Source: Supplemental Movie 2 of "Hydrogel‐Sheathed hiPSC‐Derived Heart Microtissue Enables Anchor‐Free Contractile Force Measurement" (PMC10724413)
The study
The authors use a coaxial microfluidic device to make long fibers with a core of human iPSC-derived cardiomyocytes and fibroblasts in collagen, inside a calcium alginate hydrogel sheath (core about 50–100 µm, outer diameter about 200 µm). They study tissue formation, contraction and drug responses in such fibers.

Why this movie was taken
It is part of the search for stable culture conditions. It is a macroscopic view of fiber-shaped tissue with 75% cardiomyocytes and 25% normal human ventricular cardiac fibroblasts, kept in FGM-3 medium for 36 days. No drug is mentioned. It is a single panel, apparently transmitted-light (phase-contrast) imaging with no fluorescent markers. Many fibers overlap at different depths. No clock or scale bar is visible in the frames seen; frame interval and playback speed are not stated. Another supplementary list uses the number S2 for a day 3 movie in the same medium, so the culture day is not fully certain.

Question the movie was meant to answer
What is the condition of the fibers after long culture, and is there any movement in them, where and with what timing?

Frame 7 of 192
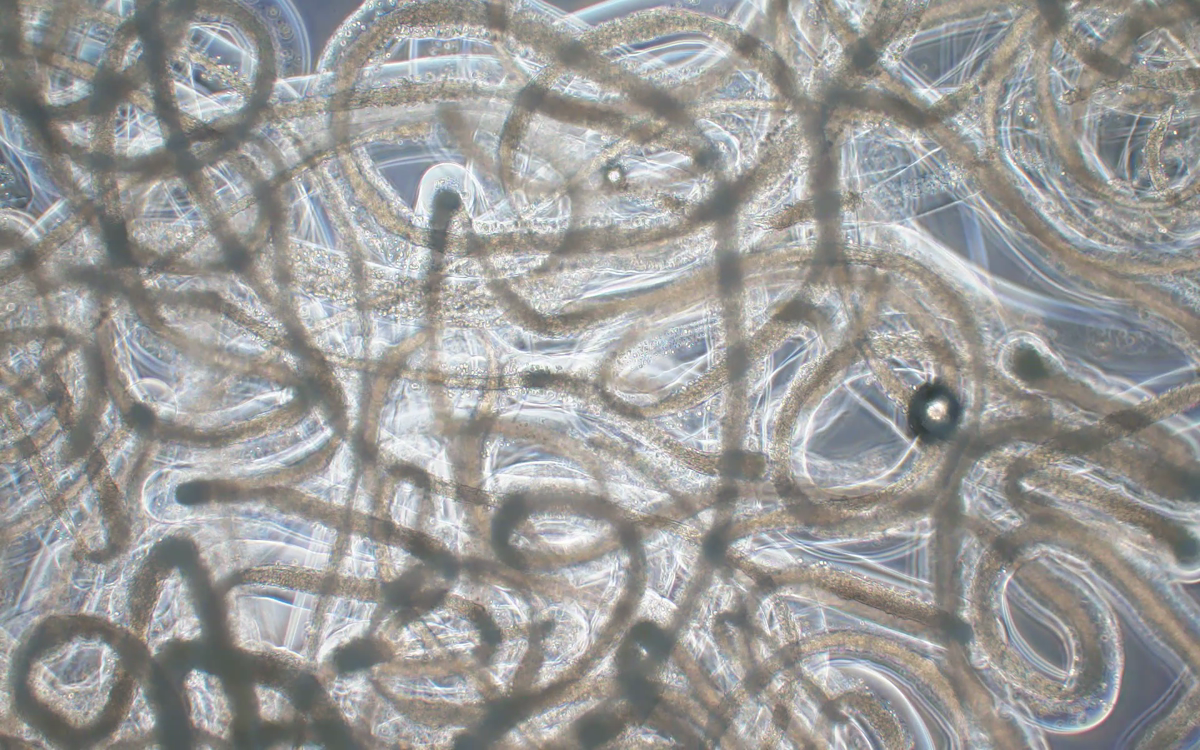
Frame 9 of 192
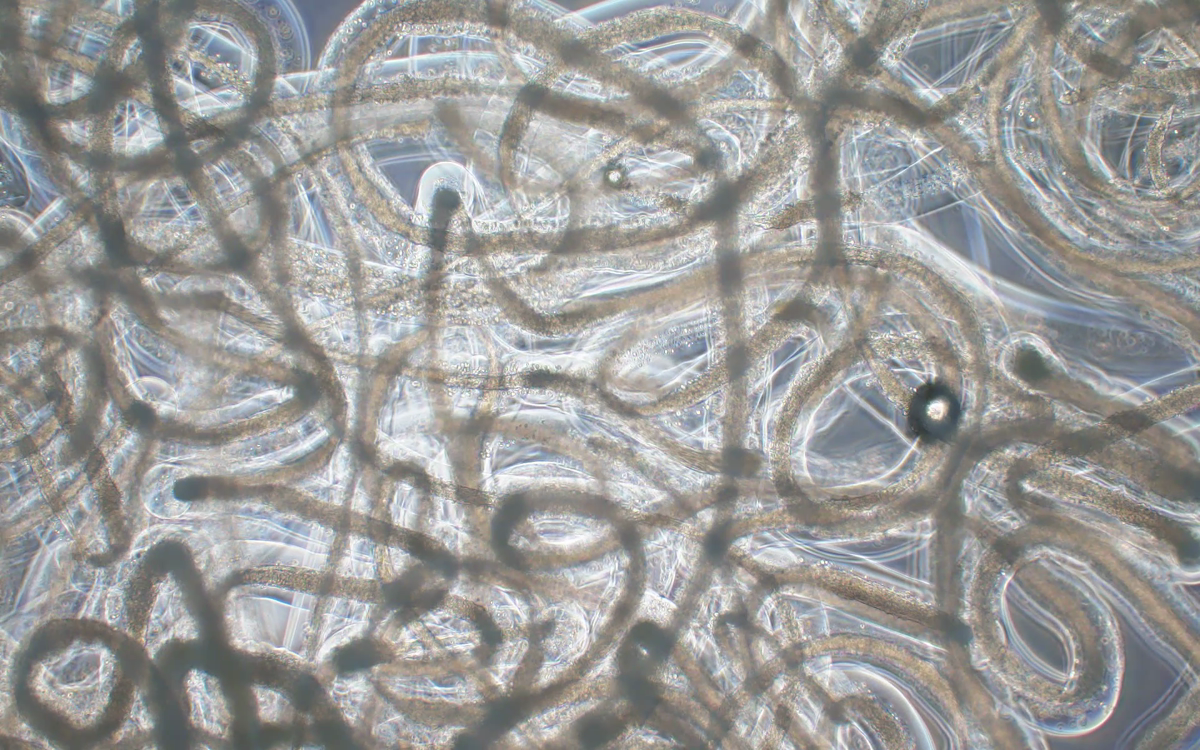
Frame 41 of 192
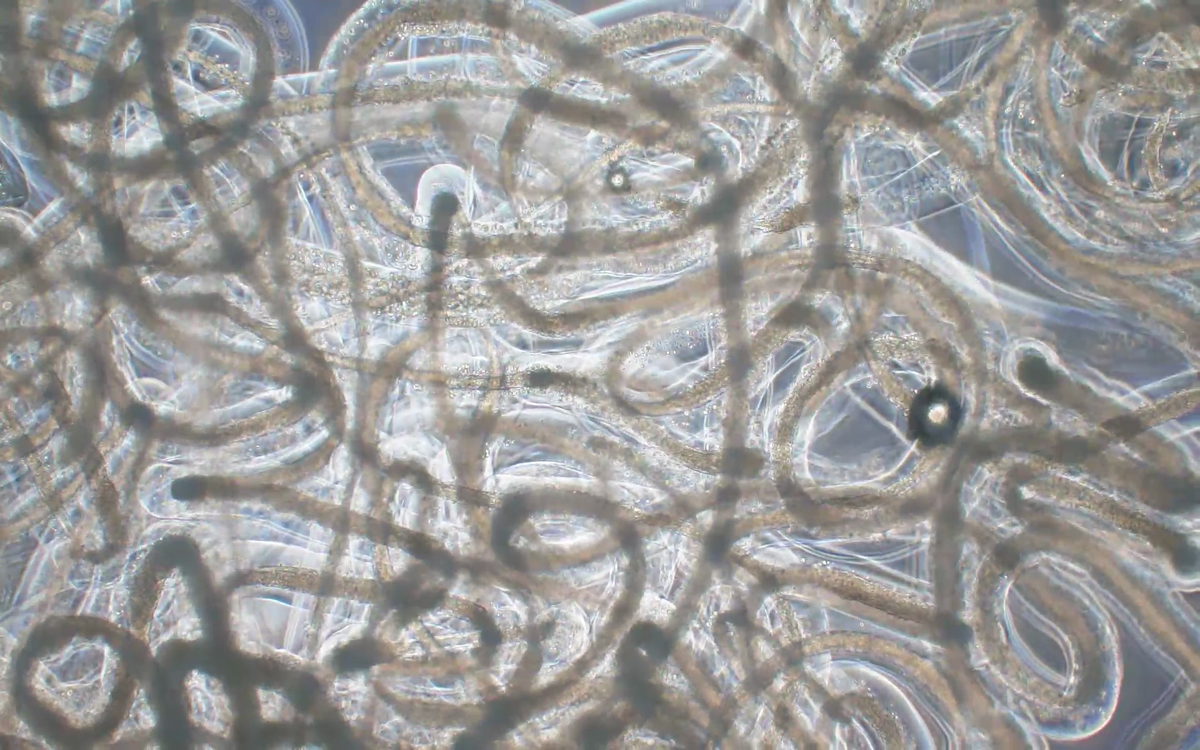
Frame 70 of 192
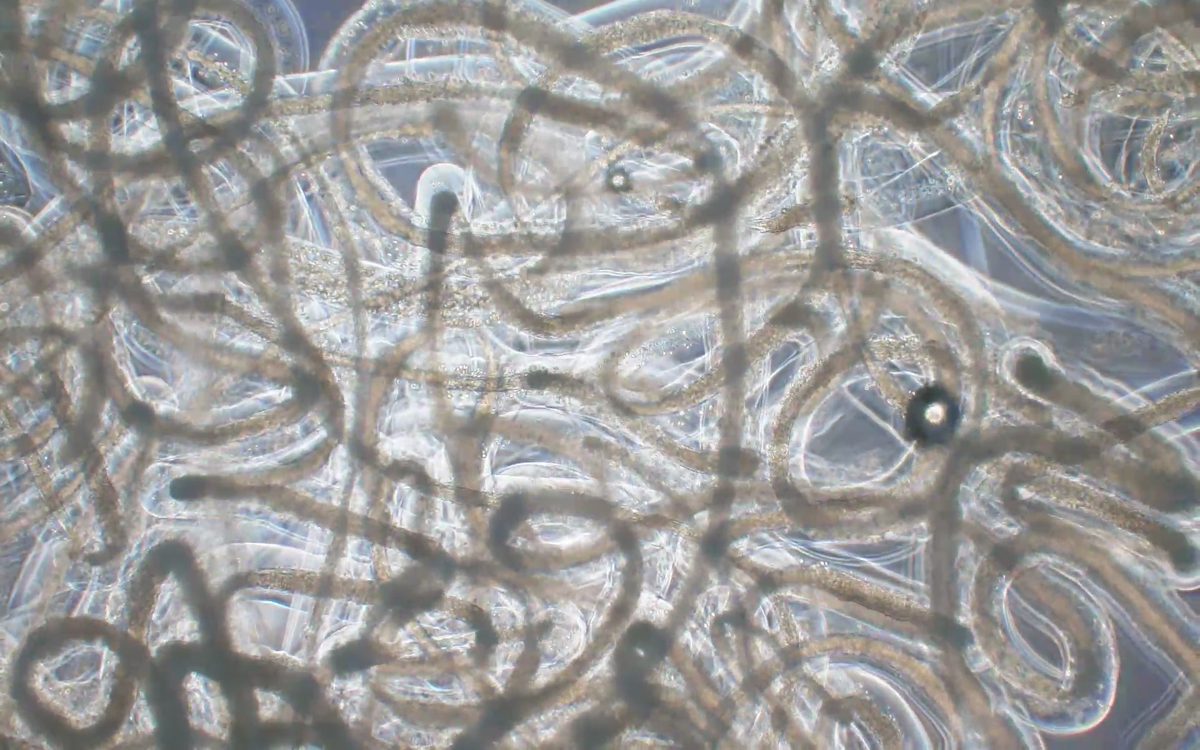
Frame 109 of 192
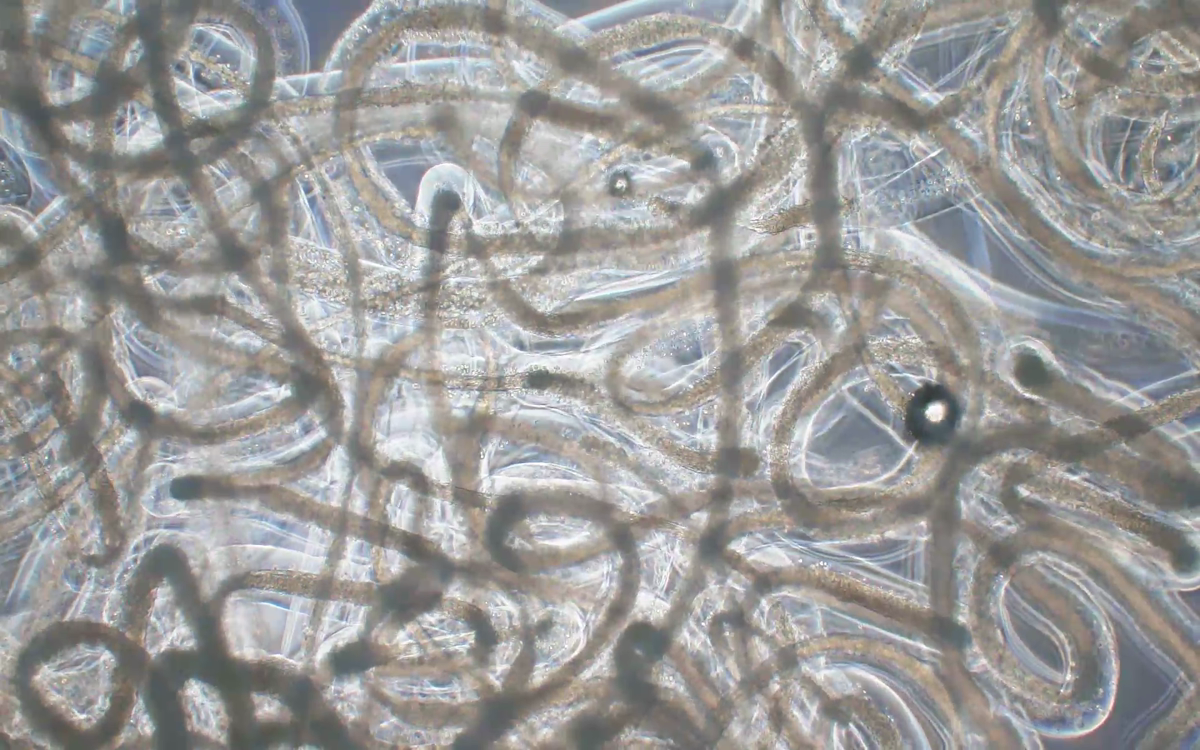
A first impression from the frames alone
The two touching cords seem to slip unevenly: they hold a near-fixed lag for many beats, then lose a whole beat quickly. The notes treat these cords as independent oscillators, but the noted peak times suggest weak coupling. The free end leads slightly in the first beats, matches the arch at about frames 26-44, and lags by 2 frames at 62/64. It still lags by only about 3 frames at 128/131 and 137/140. It then loses most of a beat within about two cycles (arch 154, free end 162) and is again within one frame at about 171/172 and 181/182. Between about 62 and 131 both run at close to 9.5 frames per beat, although their overall means differ. Fully independent steady pacemakers should slip evenly. A long plateau followed by a fast slip through antiphase is known for weakly coupled oscillators just outside locking. The likely route here is mechanical pull through touching gel, since alginate should block gap junctions. The arch and the upright central cord act as an internal comparison, because their lag grows more evenly. Only one slip is seen, timing is good to about one frame, and chance rate wander remains possible.

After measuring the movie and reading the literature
Neighbouring heart fibers drift unevenly; coupling unproven
One pair of neighbouring gel-wrapped strands of human heart tissue keeps almost the same time offset for eight beats and then falls one full beat apart within a few beats, but this is seen once in one pair, and ordinary wander of two separate pacemakers could produce it.

What cannot be settled comes first. Deciding between coupling and chance needs recurring slips, or the sheaths separated; this movie offers one slip in one pair and no intervention. The cause is therefore untested.

In this mat of alginate-sheathed human heart fibers, cords beat as a mosaic of rhythms with periods of about 7 to 10 frames. Two neighbours at lower left, an arched cord and a free end above it, were said to slip unevenly. That is confirmed. Each gives 20 clear beats. The free end starts 2.5 frames ahead, drifts behind, stays 1.5-2.8 frames behind for eight beats (about frames 64-131), then loses the rest of a cycle over about three beats (frames 140-172). Removing each cord's motion from the other's trace leaves the timing unchanged. The sheaths abut in projection, with unknown depth.

In favour of weak coupling, drift is slow at one relative phase and fast at the opposite one, beyond surrogates (p 0.001-0.02). Among 45 tracked pairs, only this one combines a run of at least eight beats with strong phase dependence in both directions. When real interval series from other cords are rescaled to these two rates, both features together appear in at most 1.3% of trials. Perfectly regular pacemakers are excluded.

Against it, the pair was chosen after viewing: 1.3% over five near pairs is about 7%, and over 45 pairs is unremarkable. Only 1 of 5 near-neighbour pairs shows the pattern. Without the three slip steps the phase dependence vanishes (p 0.69), and when the former plateau phase returned, the free end soon fired early instead of settling. Two other cords change rate by 10-20% near frame 135, and plateaus of seven or more beats occur between cords hundreds of pixels apart. Surrogates that rotate these cords' own intervals reach eight beats in 13% of trials, and the departure from a straight-line slip is ordinary. The day-3 movies are too short to test.

The paper uses this movie only to show beating after 36 days. No between-fiber timing was found in the passages read, Figures 3 and 6, or the supplement, including its day-36 staining. The nearest published result is mechanical, unstable synchrony between unconnected human heart spheroids (PMC8313529); theory predicts plateau-and-slip dynamics for mechanically driven heart cells (PMC5797104). Only the fiber setting would be new.

Verdict: a real uneven slip in one pair; rate wander is slightly ahead of weak coupling, and mechanical transmission is untested.

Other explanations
1. Weak coupling just outside locking, by mechanical pull through touching sheaths (about 35%). For: phase-dependent slip and the real-wander null; fitted coupling/detuning ratio 0.84-1.09; sheaths abut; the arch slows toward the free end's rate in the plateau and the two separate in the slip; mechanical synchrony without electrical contact is published. Against: one slip in 1 of 5 near pairs; p 0.69 without it; on return to the plateau phase the next steps are 0.05 and -0.28 cycle, not a plateau; the pair was chosen after viewing. No measurement here separates mechanical from other coupling.
2. Shared rate change in the left of the field (about 8%). For: arch, L and TL2 all speed up after about frame 135. Against: the free end slows at the same time, and TL1, TR and R barely change.
3. Tracking crosstalk or frame timing (about 4%). Against: cleaned traces unchanged; missing frames hit both cords alike.
4. Indirect electrical or ionic link, such as two parts of one cord joined out of view (about 3%). Against: mean rates differ. Not testable here.

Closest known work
Nearest: PMC8313529 (opened). Pairs of human iPSC-cardiomyocyte/fibroblast spheroids, also 75:25, beat independently with repeated phase overtaking, then synchronise regularly or irregularly when linked only by a compliant plate. Same: cell mix, separate 3D tissues, unstable synchrony. Differs: imposed compression, spheroids, no alginate sheath; contact was manipulated there.
PMC5797104 (opened): theory for mechanically driven cardiomyocytes predicts plateaus and fast phase slips just below entrainment, and summarises Nitsan et al. (cells about 100 micrometres apart on gel synchronise without contact; original not opened). Same: predicted phase pattern. Differs: single cells, fixed-frequency probe, pacing over minutes.
PMC3973360 (abstract start only): lag, lock, sync and slip of coupled flagella; different system.
PMC3123623 and PMC8178324 (abstract starts only): cardiomyocyte synchronisation through cell contact or fibroblasts.
Left as new: only the setting, loose alginate-sheathed heart fibers, and one uneven slip in one pair. In 8 searches none was found reporting this.

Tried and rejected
- Crosstalk as the source of the plateau: rejected by two-source removal.
- Perfectly regular independent pacemakers: rejected.
- Duplicate frames: excluded, except the final near-duplicate.
- Repeats in other near neighbours: none in TL1-TL2, L-L2, FREE-L, FREE-L2 (within 140 px), nor in BR-R at 251 px (R2 0.26-0.27, p 0.09-0.13).
- Clusters 8-9 first looked phase-dependent (R2 0.41, p 0.01); re-tracked as TL1-TL2 and TL2-TL3 this was not significant (R2 0.18 and 0.13).
- One-direction hints in non-touching pairs: FREE-TL3 (318 px, R2 0.53, p 0.002) and TL3-L (203 px, R2 0.26, p 0.046), a check, not re-tested in reverse; FREE-TL1 (459 px) gave R2 0.57, but 0.13 with the reference swapped. So single-direction fits are unreliable.
- UP-TL1 (488 px) has a plateau of 14-16 beats (p 0.002) and phase dependence p 0.115 and 0.022.
- Shortening of the free cord (tip minus shaft) gave similar beat times but was noisier.

